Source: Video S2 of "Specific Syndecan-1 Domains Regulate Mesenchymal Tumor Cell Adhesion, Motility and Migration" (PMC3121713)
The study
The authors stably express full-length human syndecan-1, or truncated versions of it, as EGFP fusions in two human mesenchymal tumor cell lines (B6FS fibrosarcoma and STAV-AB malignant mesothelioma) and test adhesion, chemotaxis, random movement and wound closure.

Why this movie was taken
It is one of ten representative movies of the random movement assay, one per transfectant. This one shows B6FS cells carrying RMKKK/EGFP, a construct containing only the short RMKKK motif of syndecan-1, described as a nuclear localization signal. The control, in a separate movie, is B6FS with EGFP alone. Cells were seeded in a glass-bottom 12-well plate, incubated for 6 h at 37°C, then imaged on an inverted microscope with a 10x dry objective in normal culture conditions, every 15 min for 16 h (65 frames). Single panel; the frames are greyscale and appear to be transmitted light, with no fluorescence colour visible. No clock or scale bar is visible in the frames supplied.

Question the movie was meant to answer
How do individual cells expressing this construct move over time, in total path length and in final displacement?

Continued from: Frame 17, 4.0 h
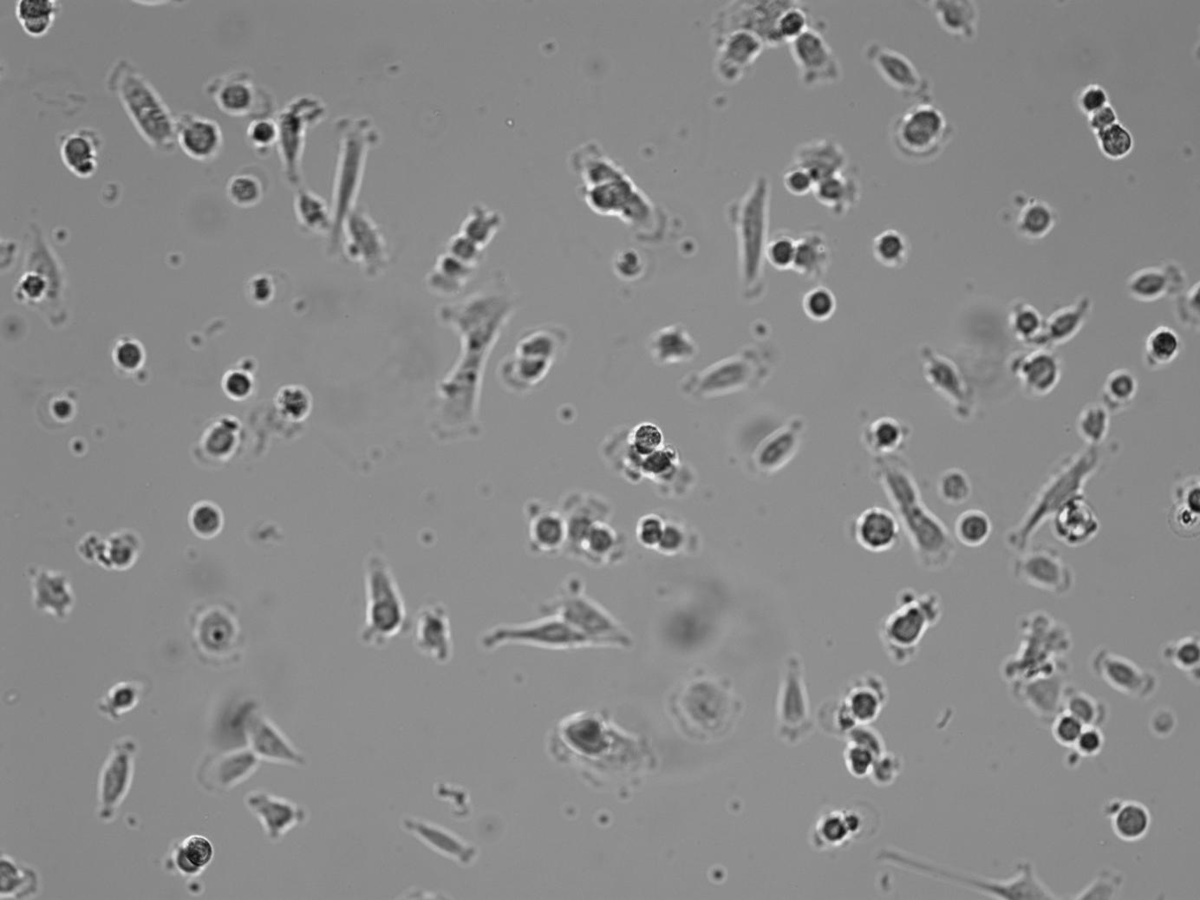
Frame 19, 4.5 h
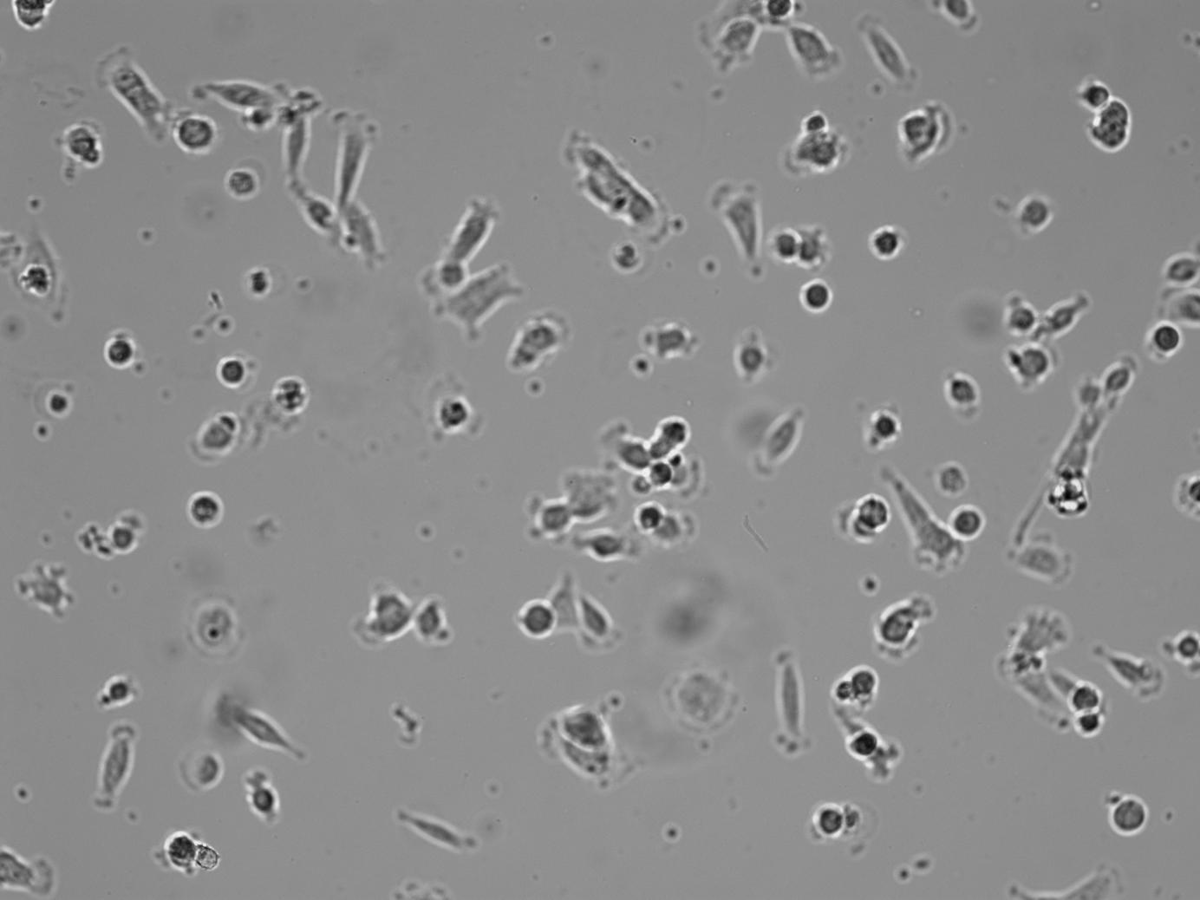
The cells' adhesions still fail faster than they produce travel, so much of the movement is recoil. One right-of-centre spindle collapses into a compact body between the last two frames, so its polarity was only temporary. Its neighbour farther out shortens differently: it fans a crescent lamella from one end by 4.2 h, then draws its tail up to that front without withdrawing it, as in the rear-release step of crawling. The hourglass pair separates within the first 15 min: one cell contracts to a short, spread star and the other rounds, which supports two joined cells rather than fusion. Below the central clump, a spindle shortens and then becomes a smooth ball, through detachment or mitotic rounding.

Repolarization can be just as quick. Above centre, a spindle shrinks to a teardrop, then rebuilds a broad front over a narrow tail. Another tapered cell fans out a ruffled lamella against a round neighbour, probably as actin assembly concentrates at one end. Near the upper left, a rounded cell elongates until it meets a neighbour.

The long-tailed cell at the lower edge leaves view within 15 min, tail included, so its rear let go; whether it crawled on or recoiled cannot be seen.

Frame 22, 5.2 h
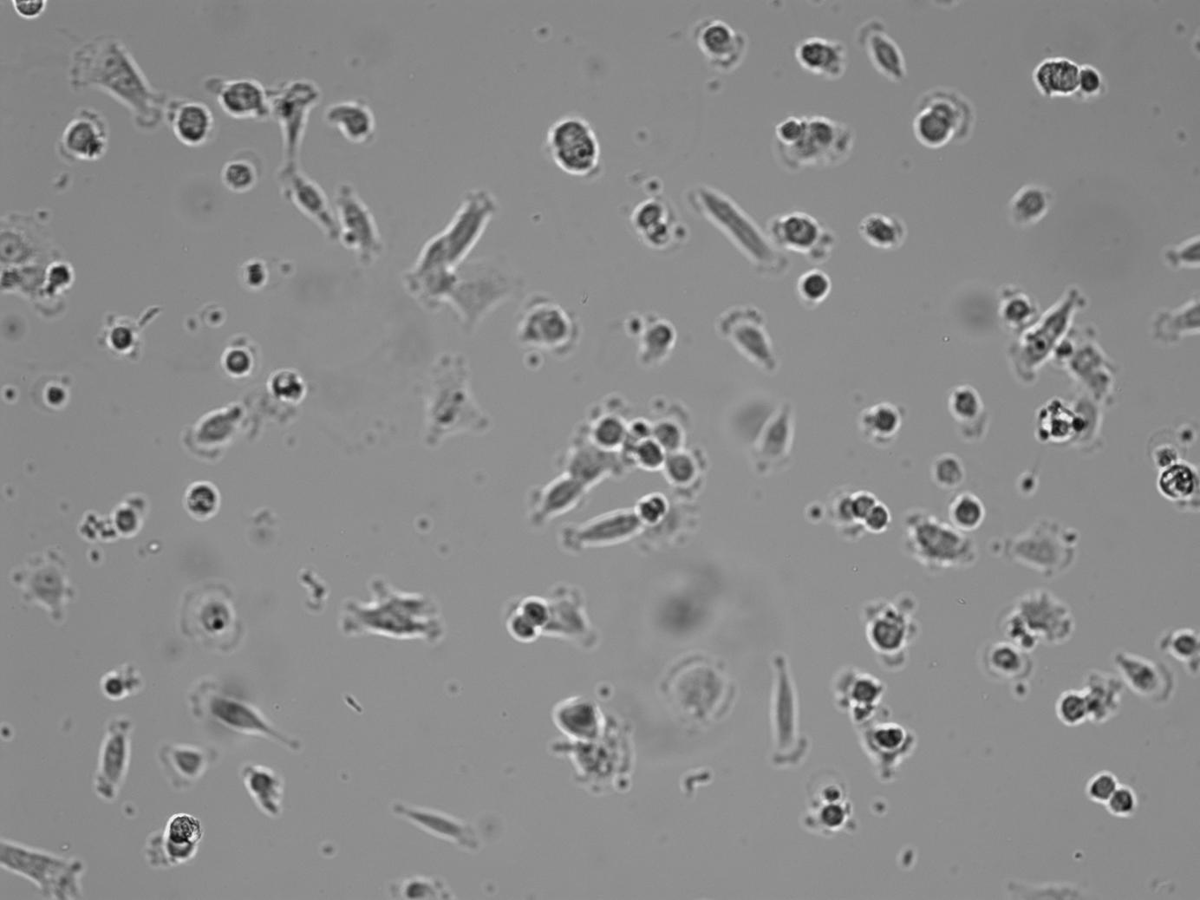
The cells are still losing contacts abruptly, and the recoil is now large enough to imitate migration. The broad elongated body above centre narrows to a thin neck, then parts; its two ends round up well away from each other. Opposing traction followed by cortical contraction would explain this, although late separation of daughters remains possible. In the far-side chain the rear lets go: the body shortens first, leaving a thin thread that later dwindles to a small remnant, consistent with a retraction fibre still stuck to the substrate. Two upper-left cells round up only in the last 15 min.

One cell does travel. The compact cell right of centre that drew up its tail keeps a crescent lamella on the same side and moves on behind it by nearly a cell diameter since 4.5 h, probably through sustained actin assembly at one end.

Adhesion recovers elsewhere. A round cell left of the central clump flattens in place, a small one above the clump's far side builds a fanned front, and the neighbouring teardrop becomes a slender spindle with little net displacement.

Two smooth round cells, one near the lower far-side corner and one below the central clump, show two touching bodies at 5.2 h. Division fits, but this frame alone cannot show that cleavage is complete.

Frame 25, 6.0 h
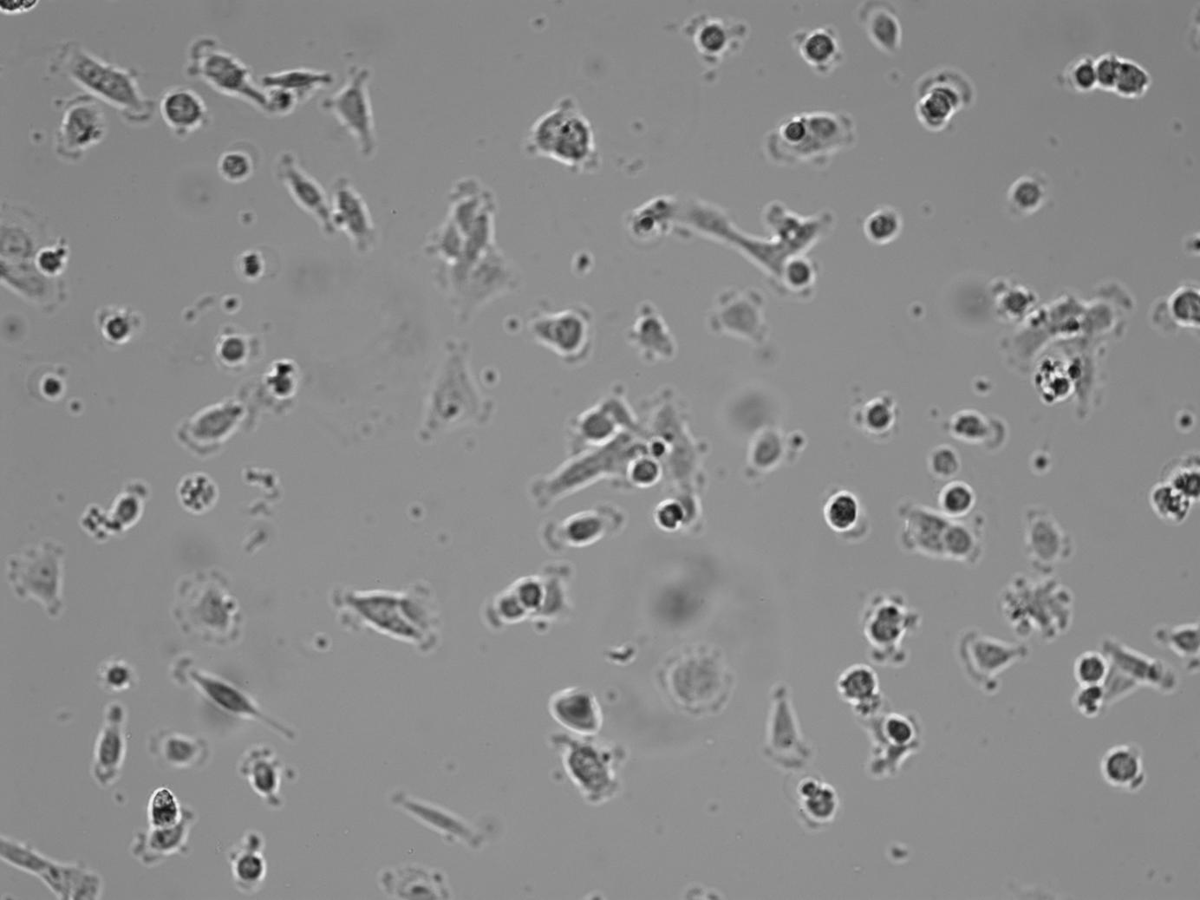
The cells gain adhesion again, mostly without travelling. In the central clump, several round cells flatten within the first 15 min and the margin stretches into an elongated body, probably as integrin contacts overcome cortical tension. Near the lower far side, a round cell becomes oval, then a fan. Above centre, the slender spindle reaches across to a starred neighbour and a rounder one, forming a chain. The lamella-led cell right of centre is the exception: it advances just over a cell diameter in 45 min, almost without doubling back.

Release continues alongside. The upper-left neck parts by 5.8 h, and its upper cell recoils into a short spindle. The upright spindle below the clump draws in its tail while its broad end stays put, so rear retraction shifts its centre without front advance. The teardrop beside the clump rounds up.

The two touching pairs of 5.2 h part company. The one below the clump stays two-lobed and is two attaching bodies by 6.0 h, which supports division. The lower far-side pair becomes one round body by 5.5 h, as large in outline as its parent, so its furrow probably regressed. In normal cells, integrin adhesion is needed to complete cytokinesis (PMC3741384), so weak grip might contribute. A smooth round cell left of centre turns berry-like, possibly apoptotic blebbing.

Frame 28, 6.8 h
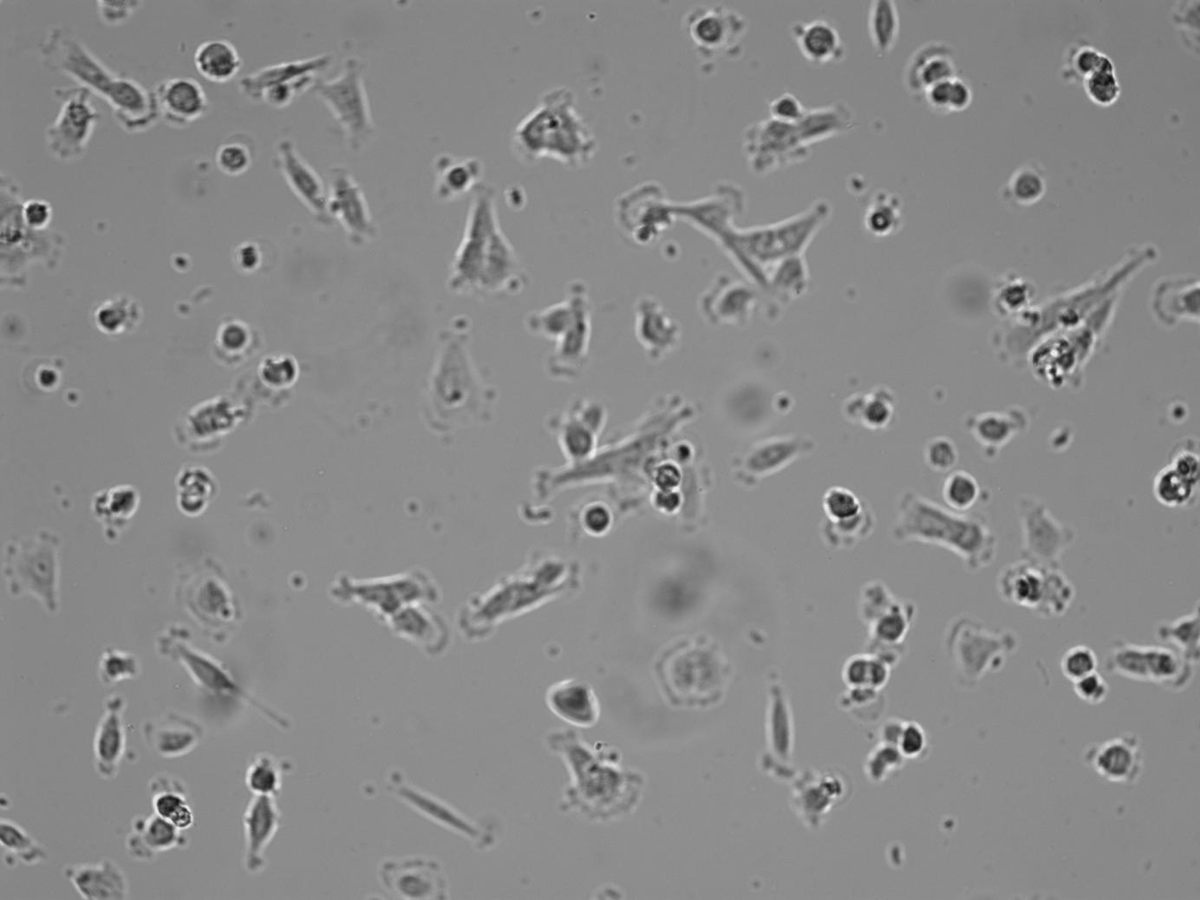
The cells now show the clearest mitosis so far, while one of them keeps crawling and others trade contact for recoil. Right of the lower centre, a knobbly cell rounds up smoothly by 6.2 h, shows a dark midline band by 6.5 h, possibly aligned chromosomes, and is two bodies pressed together by 6.8 h. This ordered rounding and cleavage is stronger evidence than the abrupt pairs noted earlier.

The lamella-led cell right of centre continues on a curving path as its crescent front swings round. Since 4.2 h it has gained about three and a half cell diameters for a path of about four, so this construct does not prevent persistent movement.

Junction failure continues: the broad unit left of upper centre draws out a neck, then parts into a small starred cell and a triangular one, and the long body at the lower-left edge splits into two shortened bodies. An upper-left spindle leaves its partner and balls up, through recoil or mitotic entry.

Adhesion gains elsewhere, as the small group below the clump and an oval cell beyond it elongate nearly in place. One lower-left cell elongates, rounds about a cell diameter away, then re-elongates against its neighbour. The berry-like cell becomes two refractile lobes; fragmentation or blebbing division could explain it.

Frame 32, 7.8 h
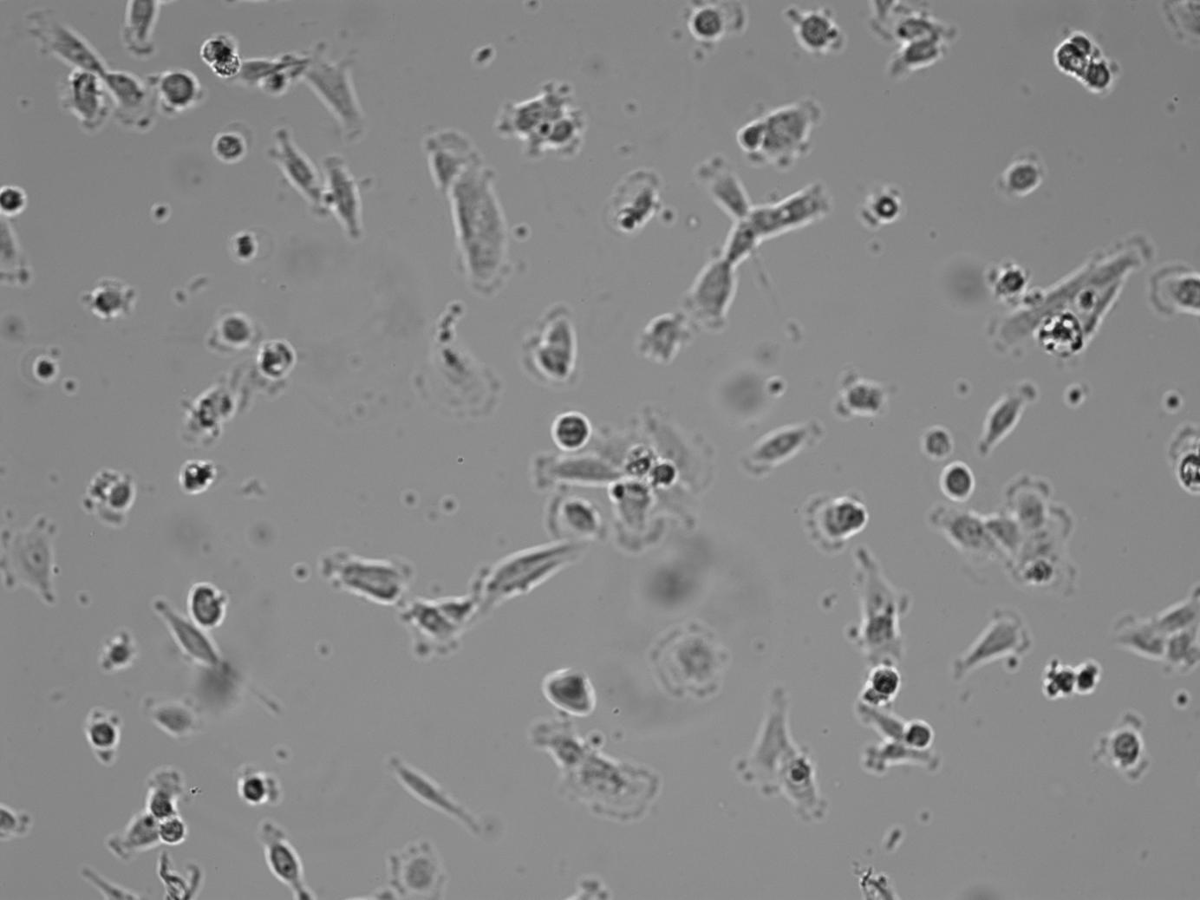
The cells now trade partners as much as they gain grip. In the chain above centre, the neck to the rounder end cell parts by 7.2 h. Freed from that pull, the middle cell draws toward its other neighbours, giving a three-armed group with a thin thread, probably a retraction fibre. Below and left of the clump, a cell bridges from its left partner to the right-hand spindle, then detaches from the left one, so displacement partly reflects changing traction between neighbours.

The crawler right of centre now stalls. Its front still reaches forward, but its tail tip stays anchored, stretching it into a spindle, so rear release probably limits its travel. Farther down, a ruffled flat cell concentrates protrusion at one end and holds a fan-and-tail shape from about 7.2 h with little travel. Nearby, an elongated cell shortens and joins two spreading neighbours. One of these was coarsely granular at 6.8 h, so granularity alone does not mark a dying cell.

A smooth round pair near the lower far side abruptly becomes berry-like after 7.5 h, possibly apoptotic blebbing. In the central clump, one cell rounds smoothly by 7.2 h and stays round, possibly entering mitosis.

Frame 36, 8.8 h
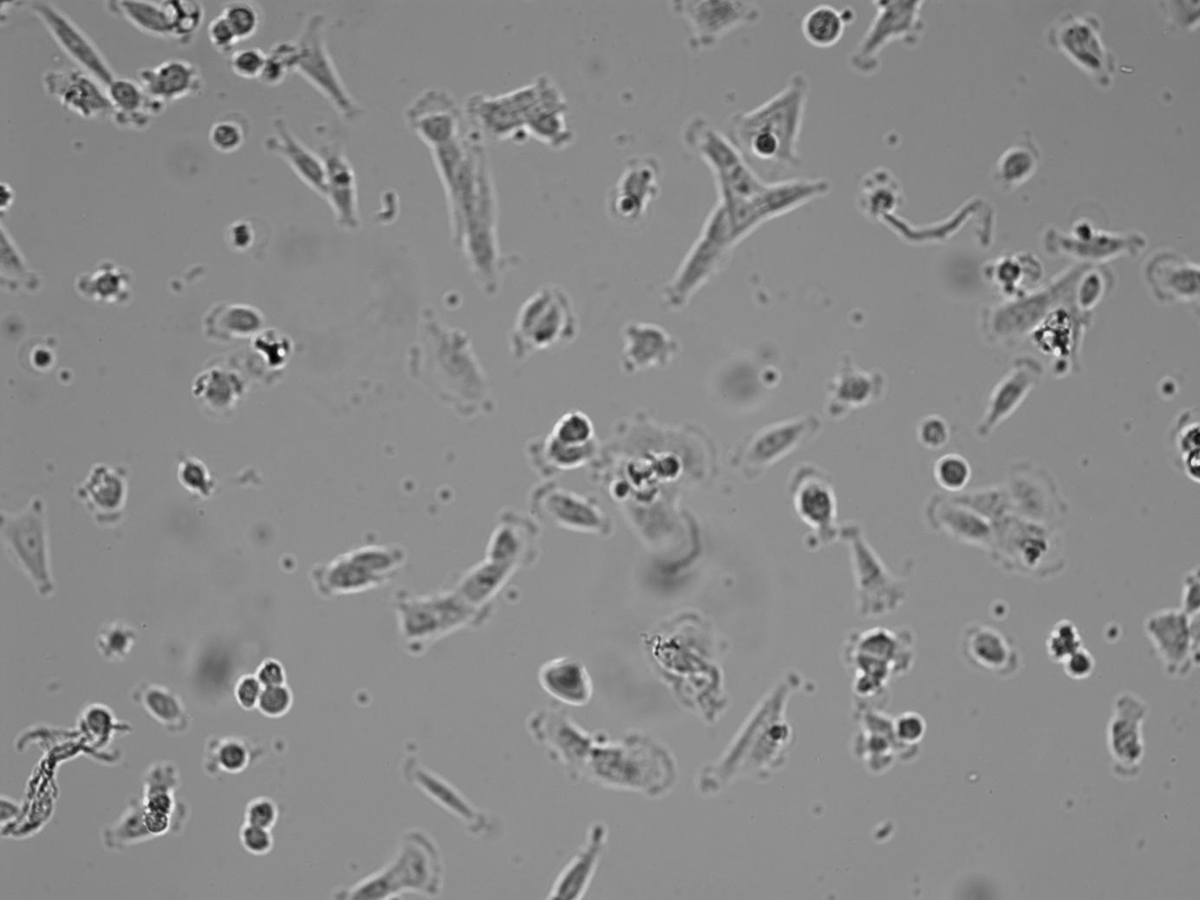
Two complete mitoses now show that a collapsing spindle need not be losing its grip. Near the lower left, a spindle becomes a smooth ball by 8.0 h and two touching daughters by 8.5 h. The round cell I suspected in the central clump elongates, cleaves by 8.2 h, and one daughter is probably flattening by 8.8 h while its sister stays round. In general, mitotic cells loosen adhesions and raise cortical tension, so division interrupts crawling. Nearby, a long-tailed spindle rounds beside a smooth cell, and the two let go and shift together by over two cell diameters. One then shows a midline band at 8.5 h, and there are three bodies at 8.8 h, so another division is likely and this jump is passive.

Interphase cells keep remodelling contacts. The linked cells left of centre part by 8.0 h and rejoin by 8.5 h. Right of centre, a stretched unit breaks after 8.2 h, leaving a triangular cell with a broad ruffled end. The three-armed group holds together as its arms lengthen.

The lower far-side berry-like pair is smooth at 8.0 h but lobed again by 8.8 h, so its fate stays open. Textured strands sweeping over spread cells are probably drifting debris, not protrusions.

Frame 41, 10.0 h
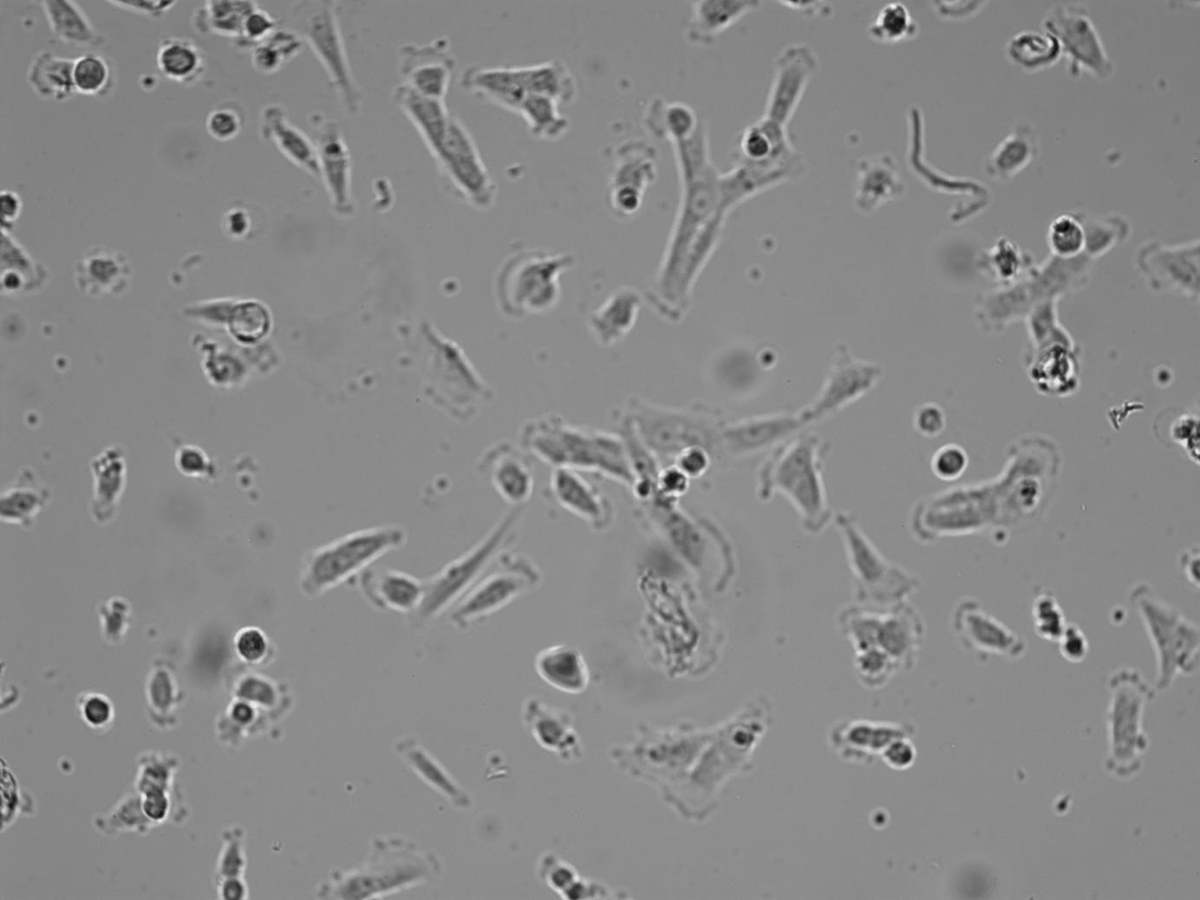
The cells are now extending further through shared contacts, but release again turns stretch into recoil. The chain left of centre now resolves into four cells. Its upper cell grips a neighbour beside the central clump by 9.2 h and pulls the connection into a thin neck by 9.8 h. When the neck parts, that cell becomes a compact oval while its former partner stays a spindle, suggesting unequal adhesion.

The crawler right of centre, stretched for over an hour, frees its tail and runs into the granular far-side cluster by about 9.5 h, where it can no longer be told apart.

Division continues to interrupt crawling. The lower-edge spindle balls up by 9.2 h and is two-lobed by 10.0 h; a smooth cell at the upper edge becomes two by 9.0 h. Recovery can be fast: the round daughter in the central clump flattens by 9.5 h, then lengthens along the clump. Two other spindles, upper left and far side, round by 9.8 h, possibly entering mitosis.

Elsewhere, the lower broad cell leaves its left partner and joins a spindle, and the three-armed group withdraws one arm and links to the triangular cell.

